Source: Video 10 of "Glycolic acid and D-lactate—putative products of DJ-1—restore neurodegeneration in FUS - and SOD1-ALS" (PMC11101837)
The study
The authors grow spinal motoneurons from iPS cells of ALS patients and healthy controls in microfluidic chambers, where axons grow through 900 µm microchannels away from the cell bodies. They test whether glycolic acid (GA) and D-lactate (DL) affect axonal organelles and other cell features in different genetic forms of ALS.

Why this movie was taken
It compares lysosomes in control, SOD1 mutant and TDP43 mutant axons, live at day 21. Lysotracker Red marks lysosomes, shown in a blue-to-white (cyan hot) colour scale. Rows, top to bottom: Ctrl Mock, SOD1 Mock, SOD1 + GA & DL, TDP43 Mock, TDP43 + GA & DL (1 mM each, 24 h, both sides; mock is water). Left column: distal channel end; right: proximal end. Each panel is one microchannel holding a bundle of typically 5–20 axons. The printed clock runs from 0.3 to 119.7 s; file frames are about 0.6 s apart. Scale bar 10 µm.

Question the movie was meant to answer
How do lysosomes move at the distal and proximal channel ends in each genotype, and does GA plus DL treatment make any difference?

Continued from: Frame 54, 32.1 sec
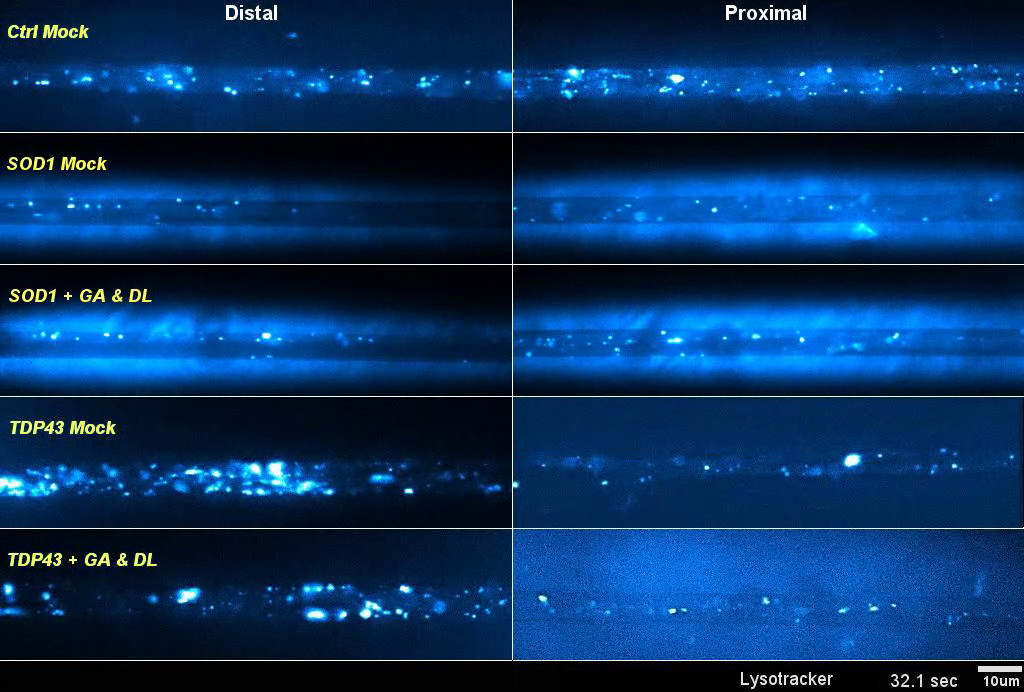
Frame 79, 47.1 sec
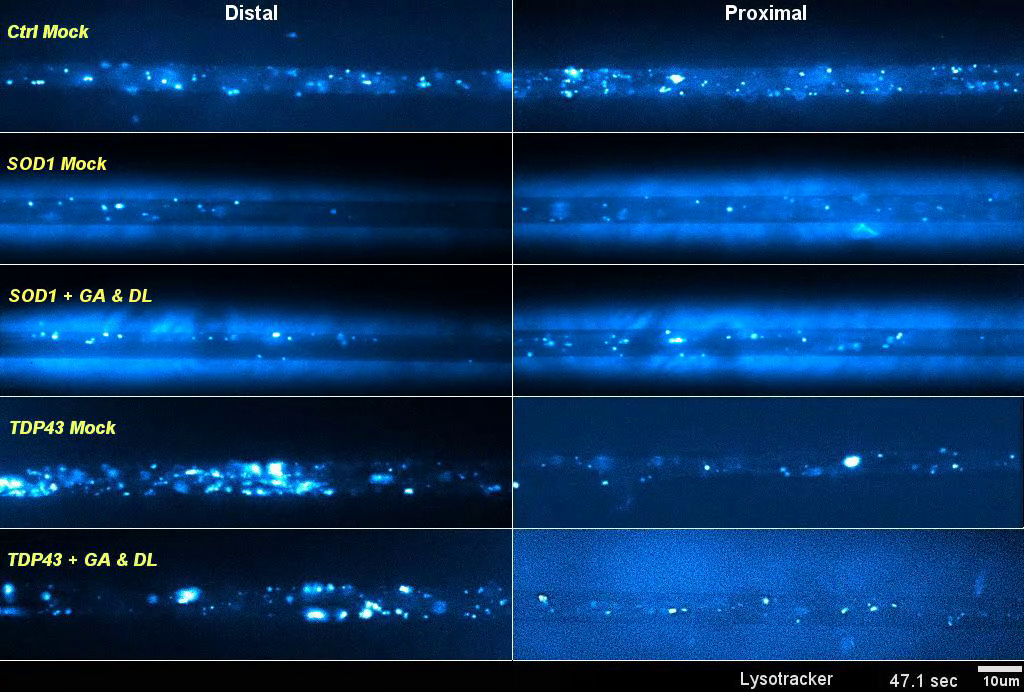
Lysosome transport runs long distances in control and in both SOD1 bundles. In distal SOD1 mock axons, the bright runner stays traceable: it gains about 11 µm inward, slowing for several seconds near parked puncta and then speeding up. The dimmer lysosome behind it overtakes, covering about 24 µm near 1.6 µm/s before pausing, and the outward organelle moves about 9 µm and stops. In treated SOD1 axons, a bright lysosome enters from the distal side at about 35 s and runs about 20 µm inward at 1–2 µm/s. Control axons complete their fast outward run, about 20 µm more in 8–9 s, and a proximal lysosome covers about 10 µm.

Dynein probably drives the inward runs, if the panels are oriented as assumed. Pauses beside parked puncta suggest crowding, tethers or opposing kinesin. The bright proximal SOD1 mock lysosome instead creeps about 3 µm, fastest in the first 5 s.

The large distal TDP43 bodies, treated or not, are unmoved after 47 s, as are most brighter proximal ones. Retention therefore outlasts this interval, with no visible mobilisation by GA plus DL.

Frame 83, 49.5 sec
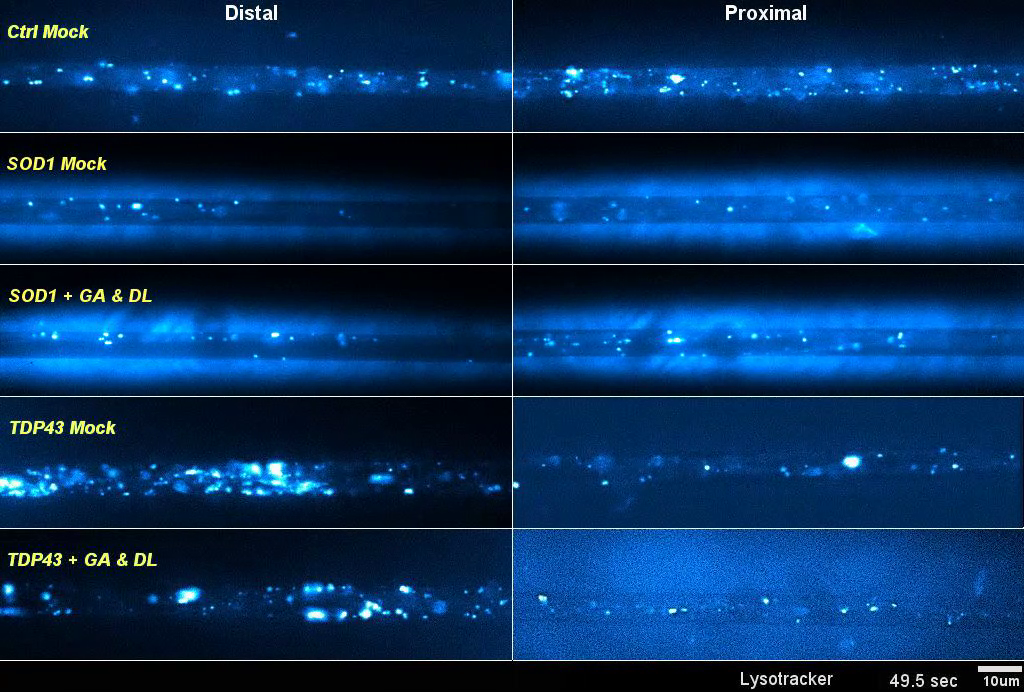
The SOD1 axons are running lysosomes inward at similar speeds with and without GA plus DL. In the distal mock bundle, the bright lysosome followed since 30 s moves about 4 µm toward the proximal side in 2.4 s, averaging about 1.6 µm/s. Farther along, a fainter one creeps about 2 µm the same way. In the treated bundle, the bright distal lysosome that entered earlier covers just over 4 µm the same way and draws level with parked ones; a smaller one trails it at the same pace.

Because neighbours hold position, these runs are not bundle drift. Dynein probably drives them if the panels are oriented as assumed. Single organelles show that processive transport survives in both conditions, but not whether treatment changes how often it occurs.

The slow proximal SOD1 mock lysosome now pauses. In control axons, a few distal lysosomes run 2–4 µm outward among parked ones, so comparable speeds are reached there too. The large TDP43 bodies remain held, treated or not.

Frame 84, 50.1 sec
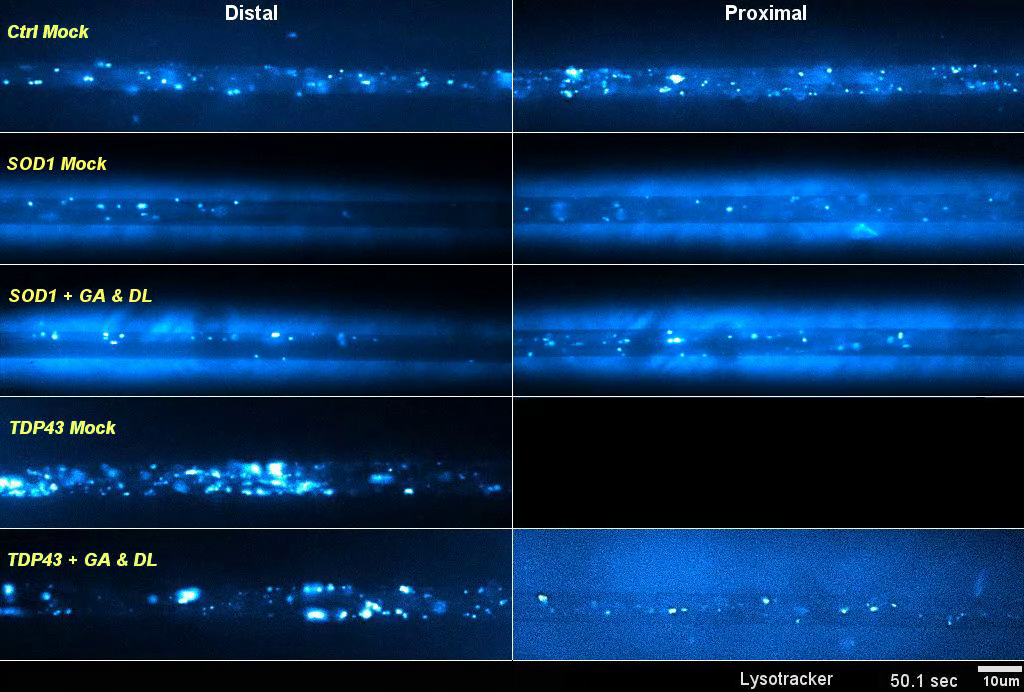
The inward run in the distal SOD1 mock axons continues. The bright lysosome advances about another 1 µm toward the proximal side, close to 2 µm/s, past neighbours that stay put. This extends the earlier same-direction steps and still fits a processive motor, probably dynein if the panels are oriented as assumed. The fainter lysosome farther along also edges inward, by less than 1 µm.

In treated SOD1 axons, the distal runner does not stop at the parked lysosomes it had reached. It advances about 1.5 µm and slides past them, near 2.5 µm/s, so the crowd beside it is no barrier; it probably travels on another track or in a neighbouring axon. Control axons again have a few distal lysosomes stepping outward by about 0.5–1 µm. The large distal TDP43 bodies, treated or not, keep their places, so no mobilising effect of GA plus DL appears on them.

Proximal TDP43 mock traffic cannot be judged because that image is missing again.

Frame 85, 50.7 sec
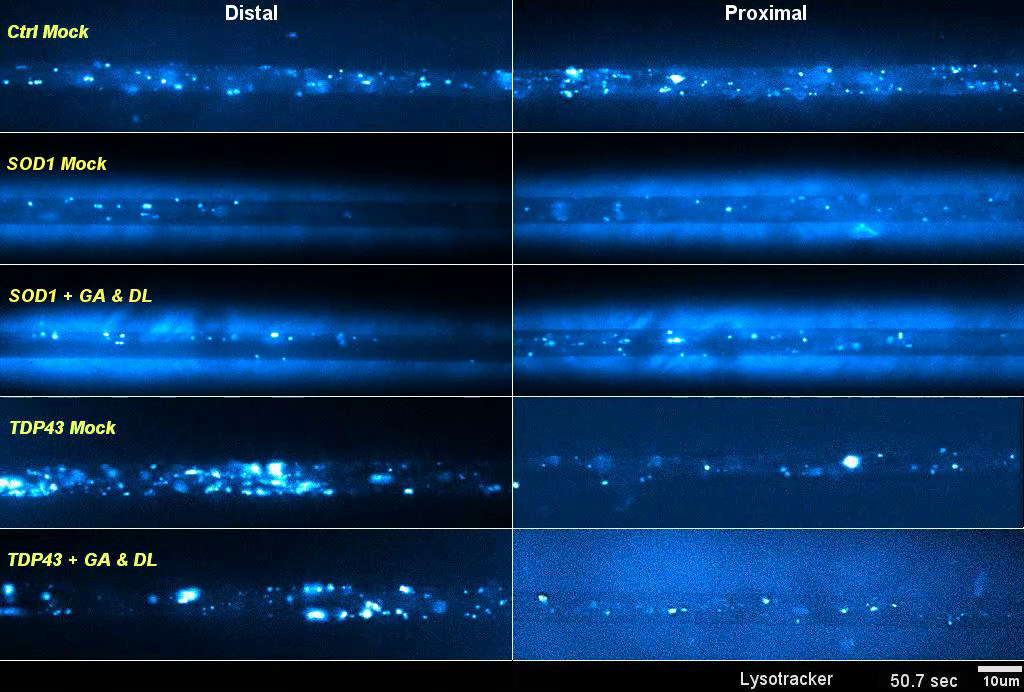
Both SOD1 bundles are still running distal lysosomes inward. In the mock bundle, the bright punctum gains about another 1 µm toward the proximal side, near 2 µm/s, while most neighbours stay parked. The pace matches its previous step, so the motor has probably not met a tether or strong opposition here. In treated axons, the bright elongated runner advances about another 1.5 µm and comes level with the next parked lysosome, again without pausing. Dynein remains the likely driver of both if the panels are oriented as assumed. Single runs this alike give no sign that GA plus DL changes the motor's pace.

Control axons continue to move a few distal lysosomes outward, by about 1 µm at most, while the rest hold their places. The large distal TDP43 bodies, treated or not, are unchanged. The proximal TDP43 mock lysosomes, including the large body, are visible again after the missing image, but their motion across the gap cannot be measured from this pair.

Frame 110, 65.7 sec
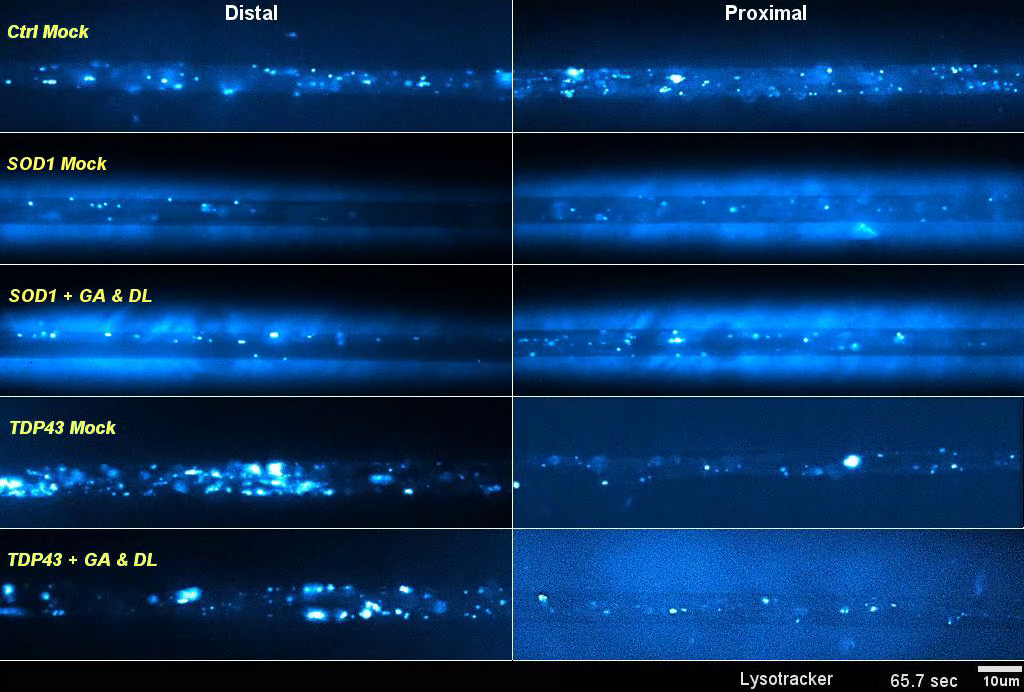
SOD1 mutant axons sustain long inward lysosome transport with and without GA plus DL. In the distal mock bundle, the bright runner covers about 13 µm more toward the proximal side, with a slow spell near 57–60 s, until it reaches parked puncta. Another mock lysosome that had been waiting ahead of it covers about 25 µm. Dynein is probably pulling, if the panels are oriented as assumed, against crowding, tethers or opposing kinesin.

In the treated bundle, the same bright runner passes the parked group and covers about 27 µm in 15 s, near 1.8 µm/s, slowing but never visibly stopping. From about 58 s a second, farther along, leaves its parked position and runs about 13 µm. A few runs per condition cannot show that treatment speeds transport.

Control axons are active as well: a proximal lysosome leaves at about 51 s and runs about 15 µm outward near 1 µm/s, while a distal pair creeps about 3 µm the other way. The large distal TDP43 bodies, treated or not, remain held past 65 s.

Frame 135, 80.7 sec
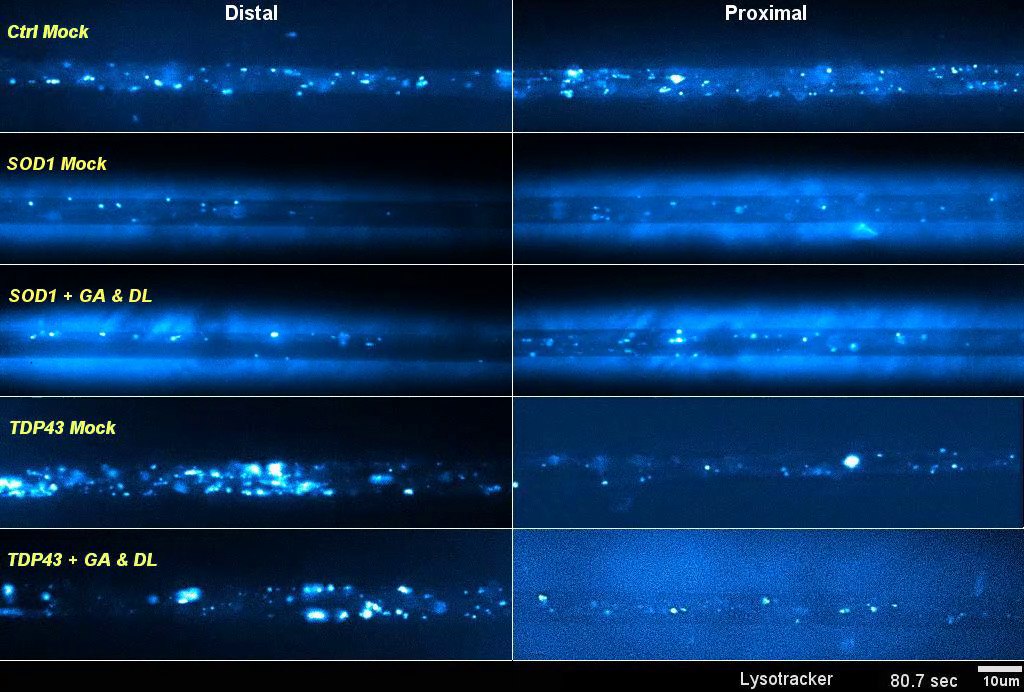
SOD1 axons treated with GA plus DL continue to move lysosomes inward while larger neighbours stay parked. The bright distal runner passes the brightest, stationary lysosome, reaches a parked clump by about 78 s and lies about 5 µm past it by 80.7 s. It gains about 29 µm in 15 s, near 1.9 µm/s, and a second runner ahead covers about 22 µm and leaves the panel. Dynein probably drives both if the panels are oriented as assumed.

In distal SOD1 mock axons, the bright runner leaves the puncta it had reached, moves about 7 µm farther and blurs away by about 73 s, probably out of focus. Other small lysosomes there advance 6–9 µm inward.

Control axons move the other way: two distal lysosomes cover about 14–18 µm and a proximal one about 19 µm outward, at about 1–1.3 µm/s. Nearly all their long runs have been outward, which means either kinesin-dominated traffic in this channel or an image mounted in the opposite orientation. The large distal TDP43 bodies hold their arrangement past 80 s with or without treatment.

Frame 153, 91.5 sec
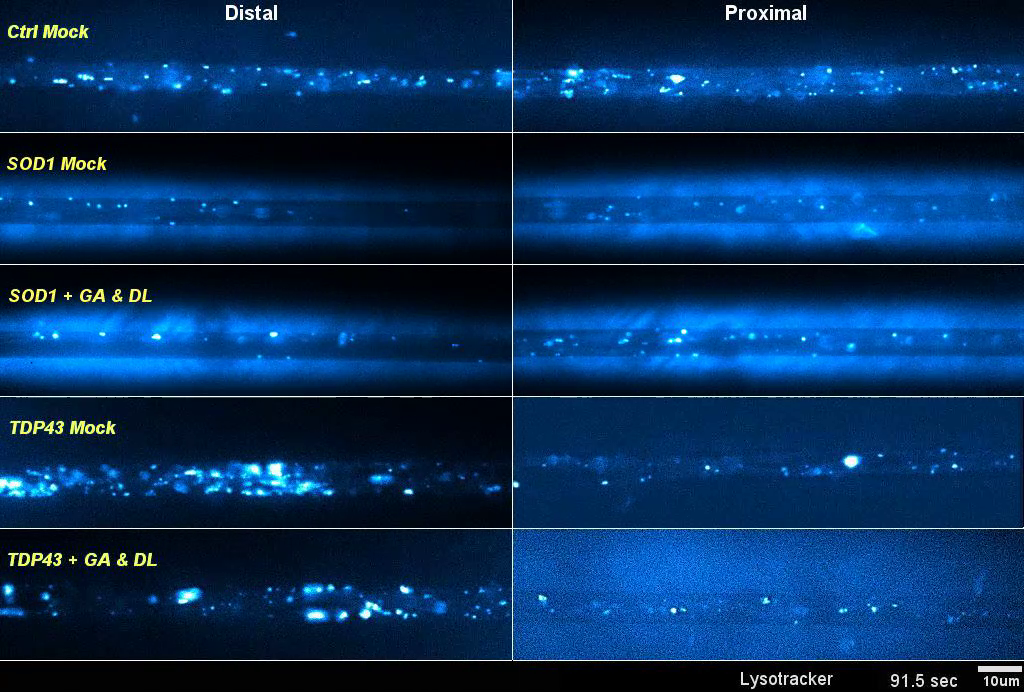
SOD1 axons treated with GA plus DL bring two small distal lysosomes together from opposite sides. One travels about 4–5 µm toward the proximal side and the other, with a smaller one close behind, about 3 µm back, until by about 90 s they form one bright spot between parked neighbours. Dynein and kinesin probably drive the two approaches, if the panels are oriented as assumed. The organelles may have docked or fused, but overlap in adjacent axons would look the same. Meanwhile the long-distance runner gains about 19 µm more inward.

In distal SOD1 mock axons, a small lysosome near the bundle's edge advances steadily inward, about 8–9 µm at roughly 0.8 µm/s. A large, hazy body also moves about 5 µm inward, mostly after 86 s, while bright neighbours stay put. It could be a big, weakly acidic organelle, a lysosome out of focus or a sliding axonal swelling.

In control axons, a parked distal lysosome restarts and runs about 18 µm outward, near 1.7 µm/s, with another close by. The large distal TDP43 bodies remain held past 91 s with or without treatment.

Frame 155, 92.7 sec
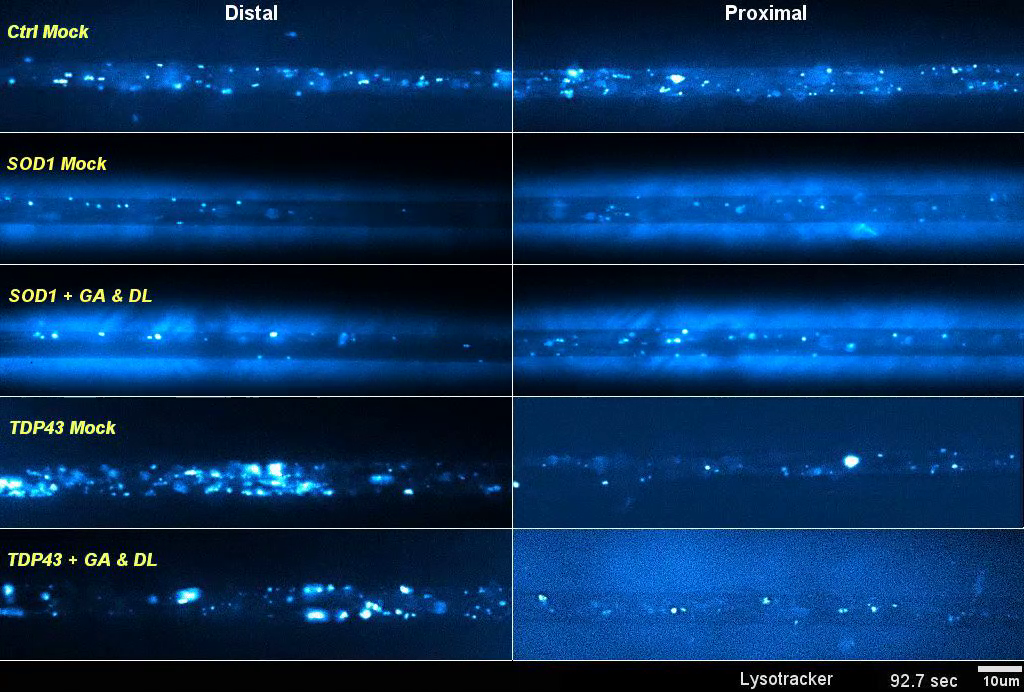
SOD1 axons keep several distal cargoes moving toward the proximal side, with and without GA plus DL. In the mock bundle, the small lysosome near the bundle's edge gains nearly 2 µm in 1.2 s, faster than its earlier average, and the hazy body advances about 2.5 µm, near 2 µm/s. That body now travels at ordinary motor speed, making a lysosome or late endosome, perhaps out of focus, more likely than a sliding axonal swelling, though it does not exclude the latter. In treated axons, the elongated long-distance runner, now near the panel's proximal side, advances about 3 µm while its neighbour stays put. Dynein probably drives these runs if the panels are oriented as assumed.

Where the treated SOD1 lysosomes met, a smaller punctum now emerges about 2 µm on the distal side. It is probably the one that had trailed the outward-moving lysosome, which favours passing or brief docking over complete fusion. Control axons have about ten distal lysosomes moving 1–2.5 µm, nearly all outward. The large distal TDP43 bodies stay held, treated or not.

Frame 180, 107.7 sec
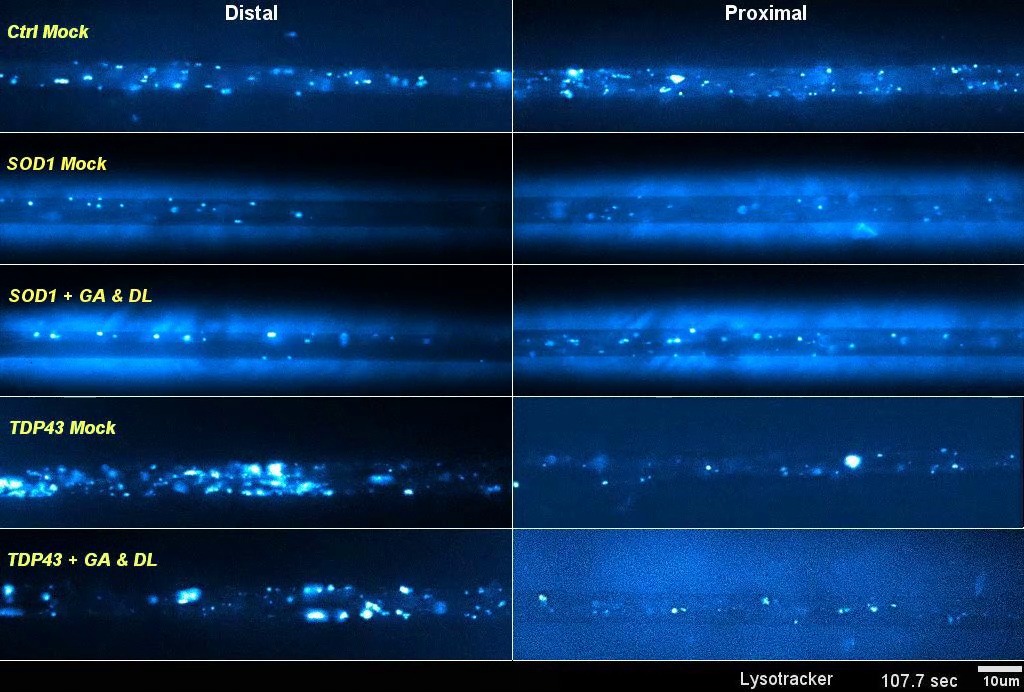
SOD1 axons treated with GA plus DL separate the distal lysosomes that met earlier. One stays between its parked neighbours, a second runs about 8 µm toward the proximal side by 103 s and then slips back 1–2 µm, and the small third travels about 8 µm the other way. Dynein and kinesin probably drive the two departures if the panels are oriented as assumed. The earlier bright spot was therefore probably overlap or brief docking, not complete fusion. The long-distance runner leaves the panel by about 98 s.

In distal SOD1 mock axons, the hazy body moves about 3–4 µm in 2.4 s, then only 2–3 µm more over 12 s, while sharpening into a compact, bright punctum, so a lysosome entering focus is likely, though acidification could contribute. The edge lysosome instead covers about 13 µm, with one short stop near 100 s, and a newcomer runs about 21 µm.

Control axons run a distal lysosome about 14 µm outward to the panel's edge. The large distal TDP43 bodies remain held past 107 s, with or without treatment.

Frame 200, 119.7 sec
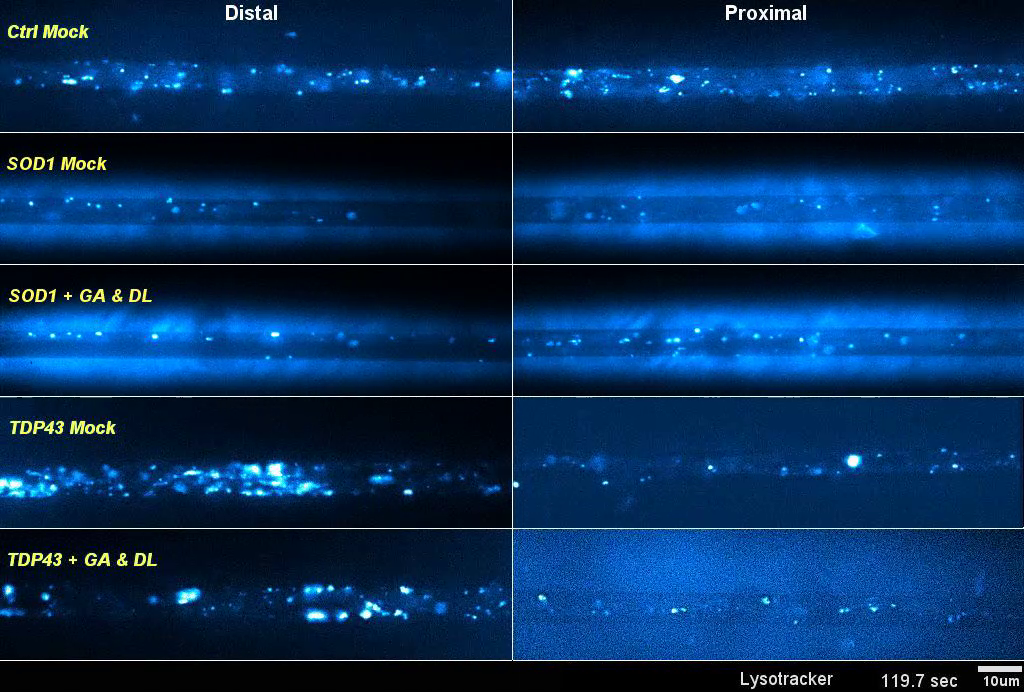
The SOD1 mock axons finish with several sustained inward runs. The distal lysosome that had slowed speeds up again and covers about 12 µm in 12 s without visible reversal, so its slowdown was reversible. Its pace, near 1 µm/s, fits a processive motor, probably dynein if the panels are oriented as assumed. It blurs again as it travels, which favours movement through focus over acidification as the cause of its earlier sharpening. The edge lysosome runs about 18 µm, near 1.5 µm/s, closing on it, and another lysosome covers about 17 µm.

In treated SOD1 axons, the small punctum that left the meeting point moves about 10 µm farther outward, while the brightest stays almost fixed. In control axons, several distal lysosomes run about 10–18 µm outward while a distal cluster creeps about 2 µm inward.

The large distal TDP43 bodies keep their arrangement through 119.7 s, with or without treatment. Long runs are therefore visible in control and SOD1 axons, whereas TDP43 axons retain a static pool that GA plus DL does not visibly mobilise. One channel per condition cannot establish a genotype or treatment effect.

